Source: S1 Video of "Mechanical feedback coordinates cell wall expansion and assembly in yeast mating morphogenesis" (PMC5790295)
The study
The authors combine a theoretical model with experiments on budding yeast (Saccharomyces cerevisiae) growing mating projections in response to the pheromone alpha-factor. They delete cell wall stress sensors, change turgor pressure or weaken the wall, and examine the effects on the cells.

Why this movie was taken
It is part of the wall-weakening experiments. The cell is mid2Δ, lacking the wall stress sensor Mid2, and is growing a mating projection. Zymolyase, an enzyme mix that degrades the 1,3-beta glucans of the wall, has been added. Left to right: DIC, propidium iodide (PI, magenta; a dye used here to stain lysed cells), and merge. In the methods for this assay, cells had alpha-factor for 1.5 h, were immobilised with concanavalin A, and were imaged for 7 min after 3 min in zymolyase, with DIC every 3 s; it is not stated that this clip keeps that interval. Scale bar probably 2 µm (value given for the matching figure).

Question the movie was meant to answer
What happens to the cell and its projection after zymolyase is added, and where and when do any changes in DIC or PI appear?

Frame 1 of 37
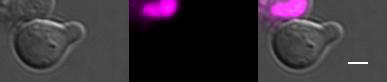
The cell is a budding yeast held in a shape that two opposing forces set: turgor pushes the plasma membrane outward, and a wall of cross-linked 1,3-beta-glucan, with chitin and mannoproteins, carries the load. Alpha-factor has made it build a mating projection, a short blunt knob on one side of the rounded body. From other work, pheromone signalling polarises Cdc42 and actin at such a tip, directing secretion and glucan synthase there, so the wall must be loosened and rebuilt at once. Mid2 normally senses wall stress and, through Rho1 and Pkc1, boosts wall synthesis; this mutant lacks that sensor, although others such as Wsc1 should remain.

Zymolyase now cuts the load-bearing glucan, testing how long the wall can hold turgor with weakened feedback, and whether growing tip or older body wall gives way first.

For now the cell is holding. Its outline is smooth and continuous from body to tip, its interior keeps DIC texture, and it excludes PI, so the plasma membrane is intact despite probably about 3 min in enzyme. The adjoining cell is already strongly PI-positive: its membrane has failed and the dye has reached its nucleic acids, though its cause of death cannot be told from this frame.

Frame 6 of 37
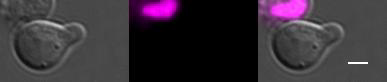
The wall still contains turgor but is probably already stretching slightly: the cell lengthens by about 0.15 µm along the body-projection axis, with the far end of the body and the tip both moving outward. The outline stays smooth, without a local bulge, and the cell excludes PI, so neither wall nor membrane has broken. Gradual loss of glucan cross-links would let constant pressure stretch the wall this way. Continued tip growth may contribute, but it would not push out the opposite end of the body; a slight focus drift cannot be fully excluded.

Inside, the cytoplasm stays mobile. Small refractile granules, probably lipid droplets or other organelles, shift and come in and out of focus from frame to frame, one near the base of the projection and another near the opposite cortex. This is what a fluid, intact interior would do, though such motion alone does not prove active transport.

The neighbour stays strongly PI-positive, as expected for a cell that had already lost its membrane barrier.

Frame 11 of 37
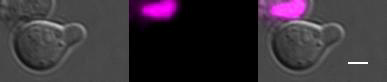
The wall keeps yielding slowly under turgor: the far body wall and the tip each creep out a few hundredths of a micrometre more, making the cell about 0.25 µm longer than at the start. It still admits no PI, so this is stretch of an unbroken wall over an intact membrane. With turgor probably roughly constant, creep at both ends suggests that glucan is being lost over the whole surface, though it cannot show how much strength is left or whether the tip is losing it faster.

The interior continues to rearrange. The granule at the base of the projection shifts a few tenths of a micrometre toward the neck and then stays there, while a second appears beside it and fades, probably by leaving focus. Pheromone-induced actin cables converge on the tip in other work and could bias such movement, but one short step fits confined diffusion equally well. Vague rounded contours in the body also come and go, perhaps vacuole edges. None of this signals lysis.

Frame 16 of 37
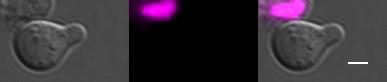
The wall and membrane still hold, while the wall goes on stretching more slowly: both ends of the cell creep out a little further, about 0.3 µm of added length since the start, and PI stays excluded. Neither tip nor body shows a local bulge, so weakening appears spread out rather than focused on one spot.

The clearest change is inside. The granule at the base of the projection appears to leave it and move just under 1 µm into the body, mostly by frame 14, then jitters back and forth; other small granules remain near the neck, so its identity is not certain. This weakens the idea of steady actin-guided delivery to the tip and favours confined diffusion or jostling by neighbouring organelles. It also argues against bulk cytoplasmic flow, because the granule near the opposite cortex stays roughly in place.

Under the wall facing the dead neighbour, small granules or vesicles change shape and arrangement from frame to frame, bordering a smoother area that may be vacuole. The cytoplasm therefore remains fluid, and nothing in this reshuffling reveals how close the wall is to failing.

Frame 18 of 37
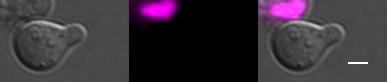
The wall still contains turgor and the membrane still excludes PI. The slow stretch continues at both ends, so the cell is now 0.3-0.4 µm, about 5%, longer than in the first frame, without a bulge or shrinkage to suggest that either the tip or the older wall has failed.

Only the interior changes noticeably. The granule in mid-body and the cluster beneath the wall facing the dead neighbour go from small dark spots to rounder bodies with a paler centre and a dark lower rim, while the granule near the opposite cortex sharpens. Because these separate structures change together within two frames, a small focus shift or slight tilt of the cell is more likely than organelles swelling, which would be expected if water balance or membrane integrity were failing.

A separate granule lies at the base of the projection, so small organelles occupy both regions and none is being swept steadily to the tip.

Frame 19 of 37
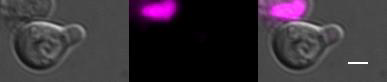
The cell suddenly loses volume and probably some turgor: within one frame the body contracts by about 0.1 µm on each side and the tip draws back as far, reversing most of the slow stretch that came before. A wall held stretched by pressure should recoil like this when water and solutes escape. The smooth interior abruptly becomes coarse, with curved, high-contrast contours in mid-body, probably vacuole and other membranes displaced by the loss. A focus shift alone would not explain this together with shrinkage and dye entry.

PI gives its first faint signal inside the projection, while the body remains dark. That suggests a membrane leak at or near the projection, where dye met nucleic acid, probably RNA, first. The signal is only just detectable and no expelled cytoplasm is visible, so the leak must be small and its site is inferred. Complete lysis and a limited leak cannot yet be told apart. Sudden failure after a slow stretch fits glucan loss crossing a local threshold.

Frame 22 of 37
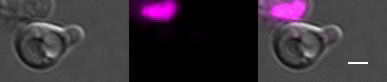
The leaking cell goes on contracting while its internal membranes reorganise. By frame 22 body and projection have shrunk again by almost as much in width, and about half as much in length, as in the first recoil, for a total loss of about 0.4 µm in each direction; most of it is over by frame 21. The leak therefore continued after frame 19 and then slowed, which fits a small, local breach rather than general wall collapse.

Inside, the tangled contours of frame 19 resolve by frames 21 and 22 into two large, smooth, rounded compartments pressed against each other. These are probably vacuoles or vacuole lobes: if the cytosol loses solutes, an intact vacuole faces a more dilute surrounding, takes up water and rounds up. DIC alone cannot identify the membrane.

PI in the projection peaks, still very weak, at frame 20 and then declines. From frame 21 a second faint haze grows in the body, in the cytoplasm under the wall facing the dead neighbour. Dye or stained RNA has probably spread from the projection into the body, though glow from the neighbour could contribute. No strongly stained nucleus is visible yet.

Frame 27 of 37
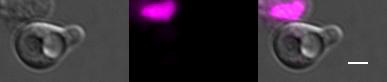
The cell settles into a quiet state after its leak: contraction has stopped, and body and projection keep their outline, so the weakened wall stands, whether or not some turgor remains.

Inside, the rounding slows. The compartment nearer the neck gains a smooth, sharply bounded edge by about frame 24, then changes little, and its darker partner stays pressed against it. If these are vacuoles, their membranes have survived the leak and they have come close to osmotic balance with the cytosol.

PI fades from the projection by about frame 24 while the neighbour stays bright, so bleaching is an unlikely cause. The body haze rises until the same time and then stops rising. It lies in the wedge between the compartments and the wall facing the dead neighbour, with a second, fainter patch on the far side of the compartments, beside the opposite cortex. Spillover from the neighbour would not skip the compartments to reach that side, so both patches are probably lightly stained cytoplasm. Dye entry that stops this early suggests the membrane leak has closed or become very slow, although signals this weak are easily distorted by compression.

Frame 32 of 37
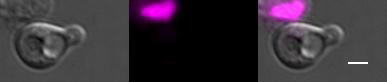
The projection begins to swell again while the body holds still. From about frame 29 the tip edges outward by several hundredths of a micrometre, and the projection's side facing away from the dead neighbour moves out by about 0.1 µm, with no matching movement of the body wall. Outward movement limited to the projection suggests that the cell still has, or has regained, some pressure and that its projection wall is the softest part. A slight tilt of the projection could look similar.

The compartment nearer the neck, probably a vacuole, changes along with it. Its neck-side edge advances about 0.2 µm toward the neck, its bright lower crescent shrinks, and its contact with the partner becomes uneven, with a dark notch by frames 30 to 32. It neither bursts nor collapses. Uptake of water or a slow push of the cell's contents toward the yielding projection would explain this; a slight roll or focus drift is the alternative.

PI does not return to the projection, and the faint haze in the body neither brightens nor condenses into a nucleus. Without new dye entry, the membrane still appears closed, or nearly so.

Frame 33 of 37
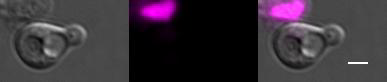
The projection's swelling speeds up. In this single frame the tip advances almost 0.1 µm and the projection widens by about 0.1 µm and looks rounder, while the body wall stays in place to within a few hundredths of a micrometre. The neck-side edge of the probable vacuole moves a little further toward the neck, and a dark granule at the projection's base becomes clearer. Because the shift is confined to the projection, the whole cell has not drifted.

Accelerating expansion restricted to the projection fits a wall that zymolyase has softened there until it yields under remaining pressure. Pheromone-guided growth would be expected to extend the tip more slowly, not widen the whole projection at once. A slight tilt or focus change of the projection remains possible but would not readily account for movement that has built up over several frames.

The body's two compartments otherwise barely change. No PI returns to the projection, and the faint body haze is unchanged, so the membrane is not yet visibly open.

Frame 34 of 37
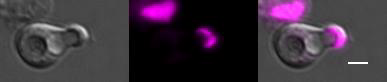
The projection is now where the cell's barrier clearly fails. Within one frame PI goes from undetectable there to a strong crescent lining the tip's far side, while the body stays nearly dark. Dye has probably entered through a local membrane opening near the tip and bound RNA-rich cytoplasm packed there, before reaching the nucleus. A faint streak just outside the tip may be the first escaping material, but the breach itself is not resolved.

The tip moves outward by 0.2-0.3 µm more as the body outline tightens by nearly 0.1 µm all round. In the body, one compartment becomes a rounder, ringed structure, and its pale partner stretches toward the neck, where a pale, dark-rimmed space now fills the base of the projection. The probable vacuole is being driven from body to projection, pushing the stainable cytoplasm ahead of it into the tip. This is what should happen if pressure drops first at the tip, where glucan was being remodelled.

Contraction of the body as the tip opens shows that its wall was still under tension, so the cell had kept or regained turgor after the small leak. The preceding swelling of the projection then reads as weakened wall yielding just before rupture.

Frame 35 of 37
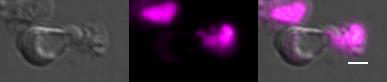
The cell bursts through its projection. Within one frame, the smooth projection gives way to a lumpy, granular mass reaching roughly 2 µm beyond the former tip, as stored turgor probably drives cytoplasm and organelles out through the weakened wall. The rounded body pulls in by 0.25-0.35 µm on every side, a stronger recoil than at frame 19, and the dead neighbour, probably stuck to its wall, is drawn along by about 0.2 µm. The older wall has therefore lost tension without visibly breaking, which supports the growing projection as the point of failure. The exact hole is hidden by the debris.

PI spreads and brightens through this mass, strongest at its far end and trailing to the neck, as expected when expelled RNA, and perhaps nuclear DNA, meets the dye. In the body PI shows only a faint crescent opposite the neck, probably residual cytoplasm squeezed between the wall and one large, smooth-edged space that has replaced the two compartments. The space itself stays free of PI, as a nucleic-acid-poor vacuole should; whether the two compartments fused or one was expelled cannot be established.

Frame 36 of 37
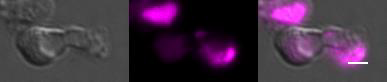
The cell keeps emptying through the projection while its body becomes permeable to dye. A smoother, sharp-edged lobe about 2-2.5 µm long now runs outward from the neck, with lumpy debris beyond it. PI is weaker inside this lobe, and the stained material lies along one flank and the far end. A membrane-bound, nucleic-acid-poor compartment, probably part of the vacuole, may be squeezing through the neck and pushing RNA-rich cytoplasm aside. A ballooning of plasma membrane or a loosened wall remnant could look similar.

In the body, PI changes from a faint crescent to a dim, even glow several times brighter. Dye has probably entered through the opened projection and bound residual RNA. The glow also covers the smooth space still seen by DIC, so stained cytoplasm may lie above and below it, or the two images were taken moments apart while the contents moved. No compact nucleus stands out, so the nucleus may have been expelled or not yet stained.

The body wall holds its contracted, rounded shape without shrinking further, so most of the elastic tension was released at the burst, and failure remains confined to the projection.

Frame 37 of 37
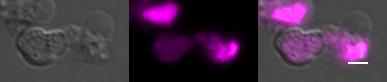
The cell has emptied its large smooth compartment. The smooth space in the body and the lobe in the neck both disappear, while a thin-edged, nearly transparent sphere about 3 µm across appears outside, beside the expelled debris. It shows no PI, so it is probably the vacuole, or part of it, squeezed through the opened projection and rounding up in the medium. That favours the vacuole reading of frame 36's lobe, although a resealed plasma membrane vesicle with dilute contents would look similar.

The body is now filled with coarse granules, probably organelles and cytoplasm occupying the vacated space. PI there brightens by about 60% and reaches toward the neck, as expected from dye binding remaining RNA, but no distinct nucleus appears. The strongest PI stays in the expelled mass.

The wall facing the dead neighbour buckles inward midway along that side, about 2 µm from the neck, while the rest stays rounded at its contracted size: slack without pressure, yet still a shell. This cell therefore opened at its projection, most likely because zymolyase had weakened the wall there past its limit, and the older wall outlasted it.

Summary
Turgor presses the membrane against a 1,3-beta-glucan wall that zymolyase cuts. Through frame 18 this mid2Δ cell excluded PI but slowly lengthened by 0.3-0.4 µm (about 5%), as a weakening wall under pressure would. At frame 19 it suddenly contracted and its interior became coarse; contraction continued to about frame 21, and a trace of PI appeared in the projection, then in the body cytoplasm, where it stopped rising by about frame 24. Large, smooth, probably vacuolar compartments formed. This fits a small leak that closed or nearly closed, with some turgor kept or regained. From about frame 29 the projection alone swelled, faster at frame 33. At frame 34 PI lit the tip strongly, and at frame 35 contents burst out through the projection while the body recoiled by 0.25-0.35 µm on each side. By frame 37 a clear sphere lay outside, the body glowed dimly with PI, and its wall was dented but still a shell. If frames are 3 s apart, which is unconfirmed, frame 19 is about 54 s into the clip, frame 34 about 99 s and the end about 108 s.

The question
The movie answers partly. It clearly shows where this cell fails: the projection swells alone (frames 29-33), PI first becomes strong at its tip (frame 34), contents leave there (frames 35-37), and the body is stained strongly only later (frames 36-37). The older wall recoils and later dents but does not visibly break. Failure has two steps in time: DIC changes and shrinkage at frame 19 with PI near the detection limit, then strong PI 15 frames later. The breach itself is never resolved. One mutant cell, without wild-type or enzyme-free controls, cannot show that tips generally fail first, that losing Mid2 matters, or whether wall thinness, composition or stress is responsible.

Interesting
1. The cell seems to leak, reseal and burst. It shrinks at frames 19-21, gains no more PI after about frame 24, then swells at the projection and recoils strongly at frame 35, so turgor had persisted or returned. Yeast has plasma membrane repair machinery (PMC12975127), but nothing here reports it; a very small leak slowing by itself would look the same. High confidence in the shrinkage, moderate in resealing. Test: image a freely diffusing cytosolic fluorescent protein with Vph1-GFP in another colour; a leak should lower the cytosolic signal at frame 19's stage, and resealing should stop the loss.

2. A clear, PI-negative sphere appeared outside (frame 37) as the body's smooth space vanished. It is probably a vacuole that survived squeezing through the neck, though a resealed plasma membrane vesicle is possible. Moderate confidence. Test: label vacuole and plasma membrane with different markers.

3. The strongest PI lay in the tip and expelled mass, with no compact nucleus in the body. The stain may be cytoplasmic RNA, or the nucleus may have been expelled. Low confidence. Test: add a histone marker and treat with RNase after the burst.

